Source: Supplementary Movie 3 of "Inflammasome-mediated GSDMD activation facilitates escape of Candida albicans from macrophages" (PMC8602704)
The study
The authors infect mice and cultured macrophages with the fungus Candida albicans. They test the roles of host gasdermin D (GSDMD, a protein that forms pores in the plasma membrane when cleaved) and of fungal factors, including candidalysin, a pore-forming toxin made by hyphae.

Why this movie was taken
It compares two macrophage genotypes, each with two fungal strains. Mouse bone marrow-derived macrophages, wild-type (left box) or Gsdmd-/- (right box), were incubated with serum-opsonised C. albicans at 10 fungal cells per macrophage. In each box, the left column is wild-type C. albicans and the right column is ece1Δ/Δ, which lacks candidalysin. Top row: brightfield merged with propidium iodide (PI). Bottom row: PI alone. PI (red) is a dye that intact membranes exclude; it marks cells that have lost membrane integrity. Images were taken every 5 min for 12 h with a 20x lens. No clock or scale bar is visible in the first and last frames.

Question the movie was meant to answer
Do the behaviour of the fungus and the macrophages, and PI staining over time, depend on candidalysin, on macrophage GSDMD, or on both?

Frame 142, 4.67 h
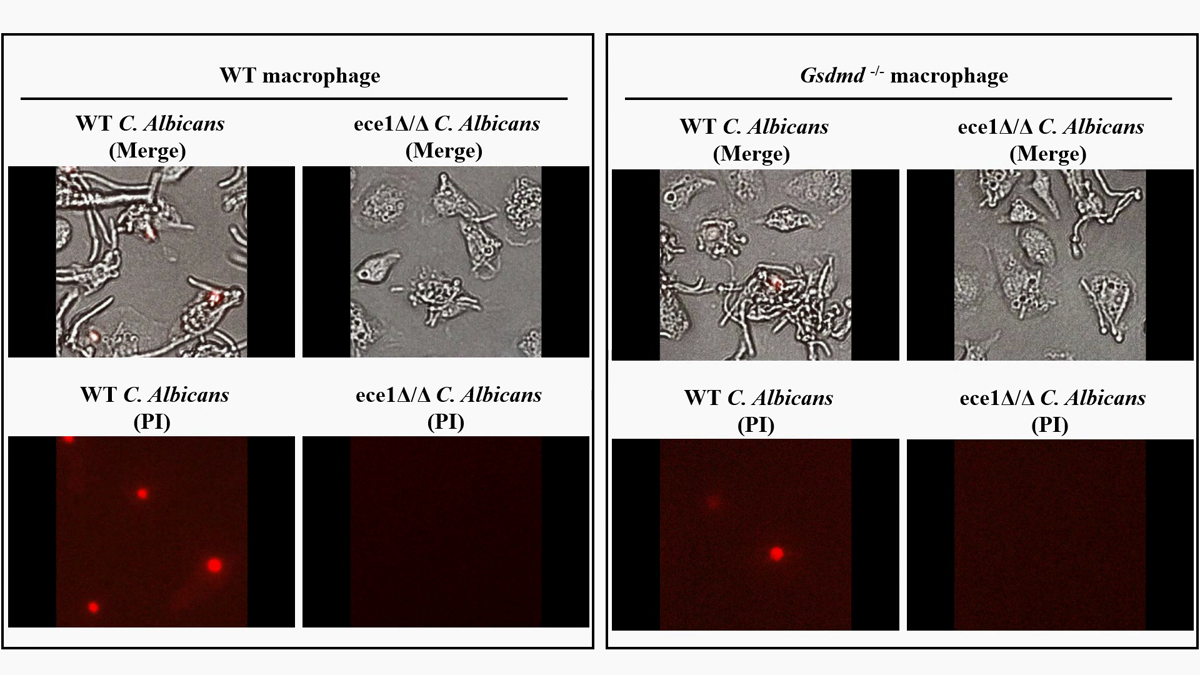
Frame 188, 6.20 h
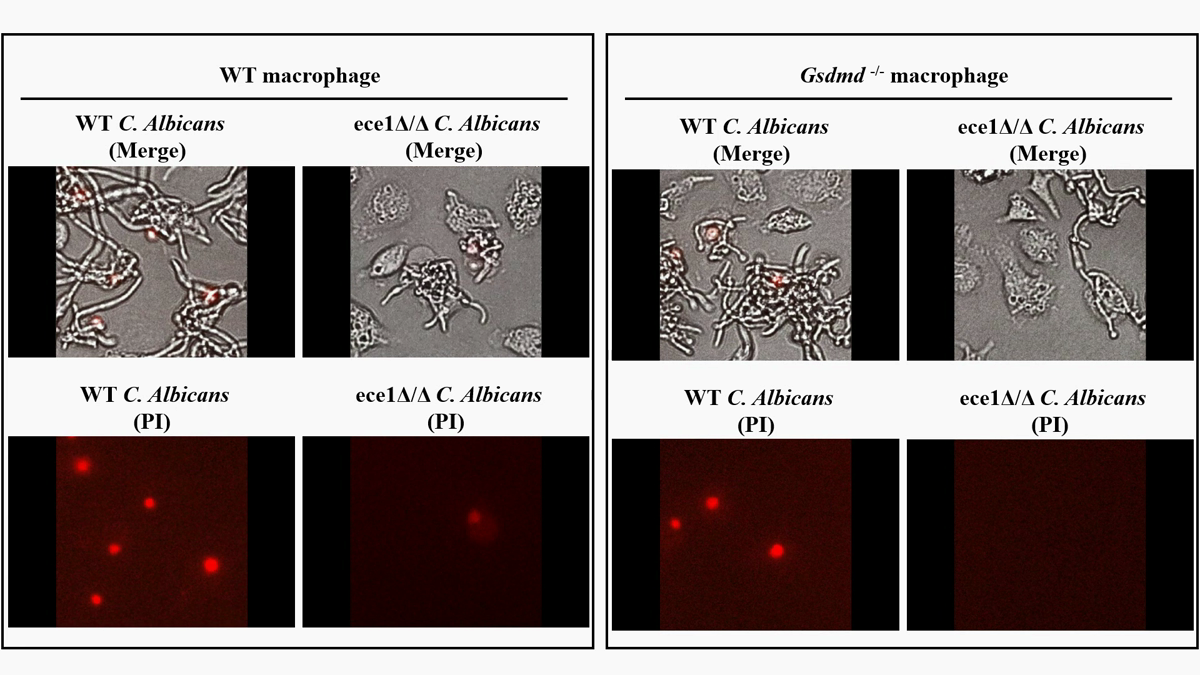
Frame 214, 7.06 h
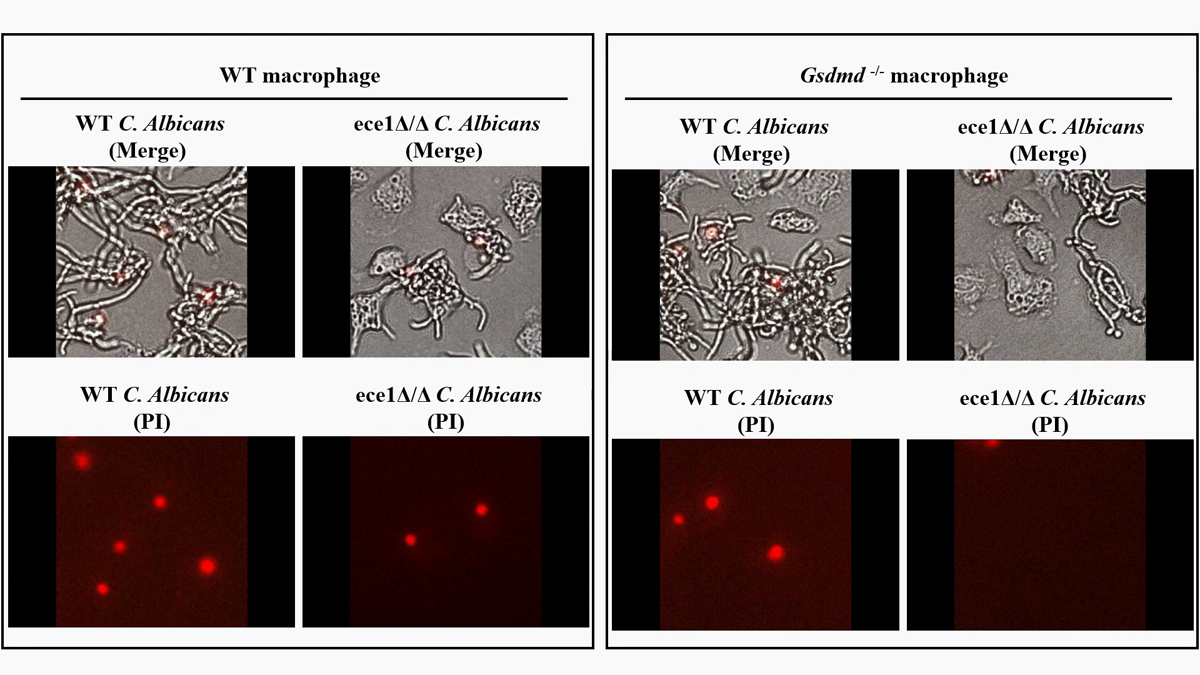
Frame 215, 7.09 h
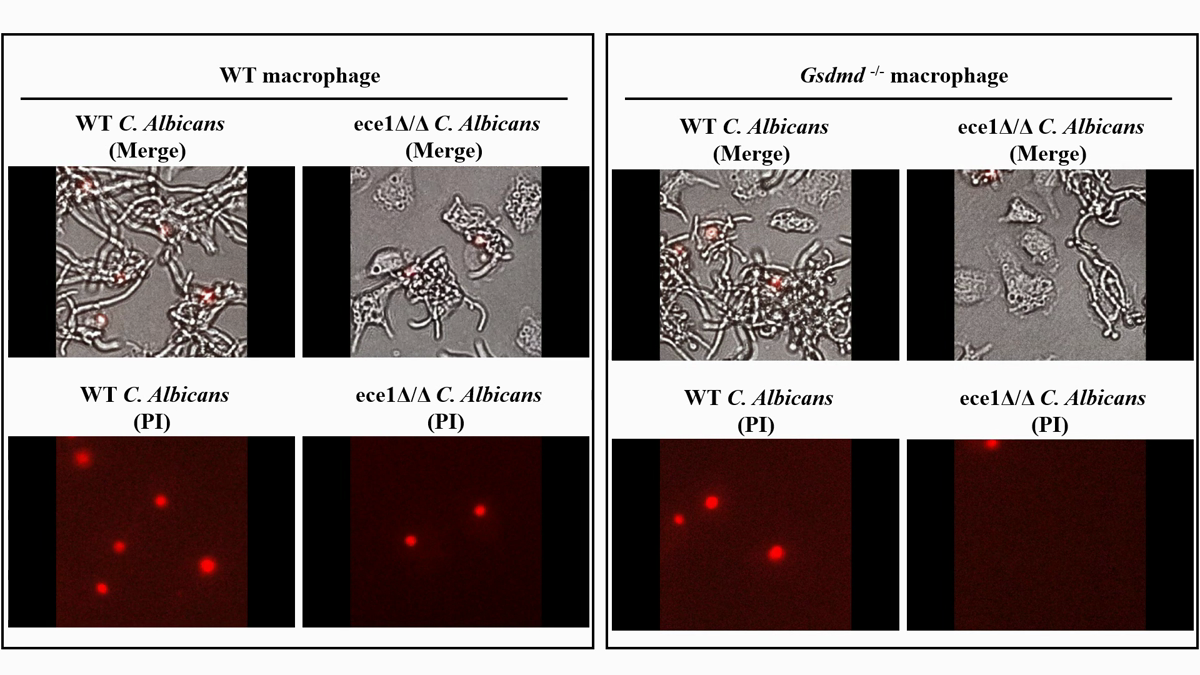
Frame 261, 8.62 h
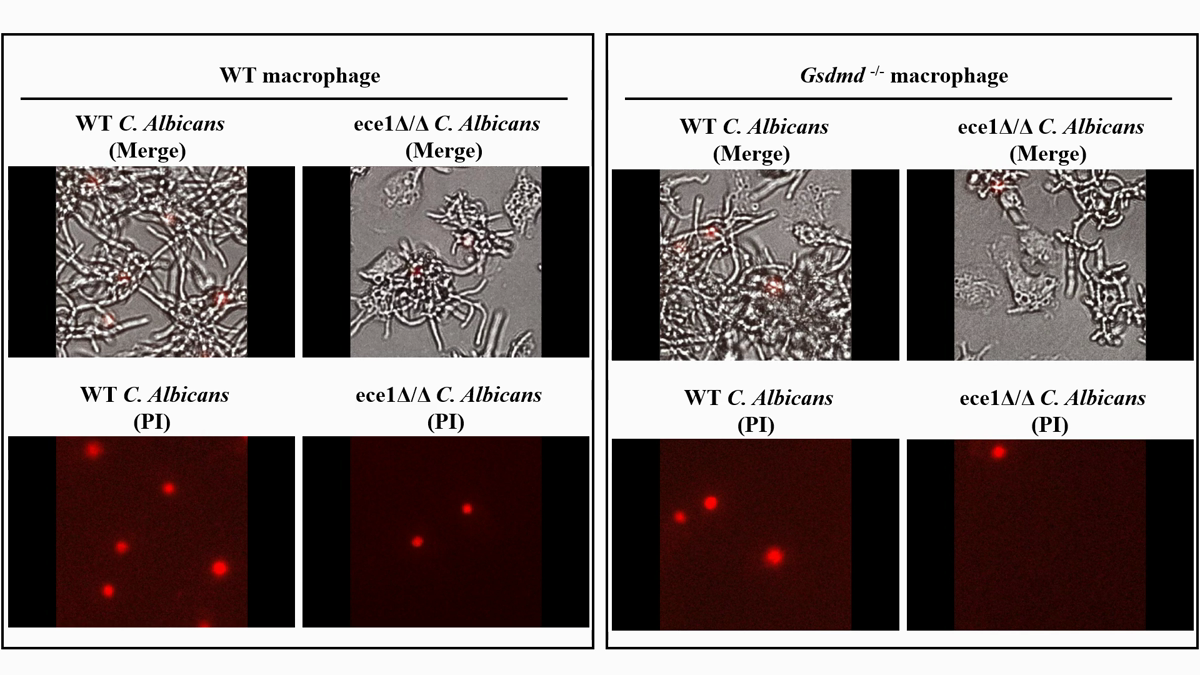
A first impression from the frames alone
A smooth balloon forms while the macrophage still excludes PI, and fills with PI about one imaging step later. Seen: a fungus-pierced WT macrophage puts out a pale, smooth balloon with no PI at about 6.2 h. By 6.5 h it has a PI-positive nucleus and faint haze in the balloon, which later fades. Inference: ion and water entry comes before a dye-sized breach, so swelling and PI entry may be separate steps, here without candidalysin. Possible causes are early GSDMD pores, small hyphal tears, or membrane detaching from cortex followed by NINJ1-type rupture. Known: ballooning accompanies pyroptosis, but it is not specific to it.

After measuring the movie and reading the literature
Macrophage balloons just before its nucleus stains
One macrophage pierced by fungal filaments blew out a smooth membrane balloon one image before a death dye entered it, but this order was clear in only 3 of 10 ballooning cells that I sequenced; in 5 the dye came with or before the balloon.

A wild-type macrophage full of candidalysin-deficient filaments puts out a smooth pale dome and, one displayed image later, has a PI-positive nucleus. This is real. In the merge the dome is absent at frames 184-186, present without a red nucleus at 187-189, and joined by a red nucleus at 190-192. In the PI panel the nucleus is +4.1 in the step before entry, close to the +3.6 glow at a control patch beside the stained neighbour, then +116; the dome goes from +1.5 to +34.6. The same measure catches the neighbour's first haze at +10.6. Dye then fills dome and tangle together, so they are one cell.

The order does not generalise. Of 10 dome-forming cells followed image by image, 3 are dome-first, 5 dome with or after PI, and 2 ambiguous. The neighbour in the same field shows diffuse PI with or before its dome. None of 5 Gsdmd-/- cells is clearly dome-first, and another Gsdmd-/- cell stains gradually with no clear dome beforehand. These cells were chosen for legibility and judged by eye, so 3 of 10 is a description, not a rate.

Timing is coarse. The merge has 105 image changes over a nominal 12 h, and the PI panel is not synchronous with it, leading for one cell and trailing for the other. The target's order rests on one image interval, about 5-7 min.

The decisive tests are absent: volume, calcium, graded dyes, osmoprotectants, NINJ1 or cortex markers, and fast imaging. Whether water and ions enter before a dye-sized breach therefore cannot be told here. Terminal swelling is the simplest reading; a single leak whose nuclear PI signal takes minutes to build remains a close rival. Domes occur in 5 Gsdmd-/- and 2 Casp-1/11-/- cells with wild-type fungus and 2 WT cells with the candidalysin mutant, so none of these factors alone is required for a dome; loss of GSDMD and candidalysin together was not legible.

The paper counts PI-positive cells and escaped hyphae; my text searches found no account of ballooning. Fig. 6a moves from a negative 5 h image to a 6 h image with PI and a faint unlabelled dome. The page image of Supplementary Fig. 4b was not viewed.

The nearest opened paper, PMC6294780, reports BMDM swelling about 13 min before dye entry. What remains is a small Candida example of a known sequence. Five searches and a few partial readings cannot establish priority.

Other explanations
Causes 2-4 can overlap with each other and with swelling, so the probabilities do not sum to 1.
1. One continuous leak, PI below detection or not yet bound at the dome image: about 0.4. For: 5-7 min sampling, compressed video, faint early PI in the neighbour, 5 of 10 cells with no lag. Against: at most about 4% of the next signal in the target.
2. Early GSDMD pores in this WT cell: about 0.25. For: WT host; 0 of 5 Gsdmd-/- cells clearly show dome-first, so a GSDMD role in the lag is not excluded. Against GSDMD being needed for the dome itself: 5 Gsdmd-/- domes.
3. Hyphal tear or stretch: about 0.35. For: clear domes are on filament-filled cells. Against: no tear is visible, and a tear should admit PI at once.
4. Membrane-cortex detachment then NINJ1-type rupture: cannot tell, no marker; the dome outlasts PI entry.
5. Order produced by panel offset: about 0.1 for the target. For: panels are out of step, with changing sign. Against: the order holds inside the merge by one image.
6. Dome from the adjacent spindle-shaped cell: below 0.05; dye fills dome and tangle together.

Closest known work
Nearest opened: PMC6294780 (passages). Same: mouse BMDMs swell, about 13 min before Sytox Green entry, and form balloon-like protrusions. Differs: toxin or flagellin triggers, not a fungus; protrusions there are concomitant with dye entry. Left as new: one clear Candida-infected cell with a visible dome an image ahead of PI without candidalysin, and domes in Gsdmd-/- and Casp-1/11-/- cells.
PMC4888881 (passages): Candida-infected macrophages, ASC specks and DRAQ7; variable delay to death and some death without specks. No ballooning in the passages read.
PMC6189146 (passages): candidalysin-dependent and independent damage by PI; no balloon timing in the passages read.
PMC9754625, PMC10307626, PMC4072798: search abstracts only; NINJ1 rupture and Candida pyroptosis.

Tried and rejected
Duplicate or reordered frames for the target: rejected, as the dome grows over three distinct merge images. Using the PI panel as a clock for the merge: rejected, steps differ and lag by several frames in Movies 1 and 4. Automatic PI-onset detection gave edge and compression false hits in the main movie and Movie 2, so no frequency or genotype comparison is claimed. The earlier version's claim that dome-before-PI holds without GSDMD was withdrawn: 0 of 5 Gsdmd-/- cells are clearly dome-first. Dome growth was not measured (out of memory).

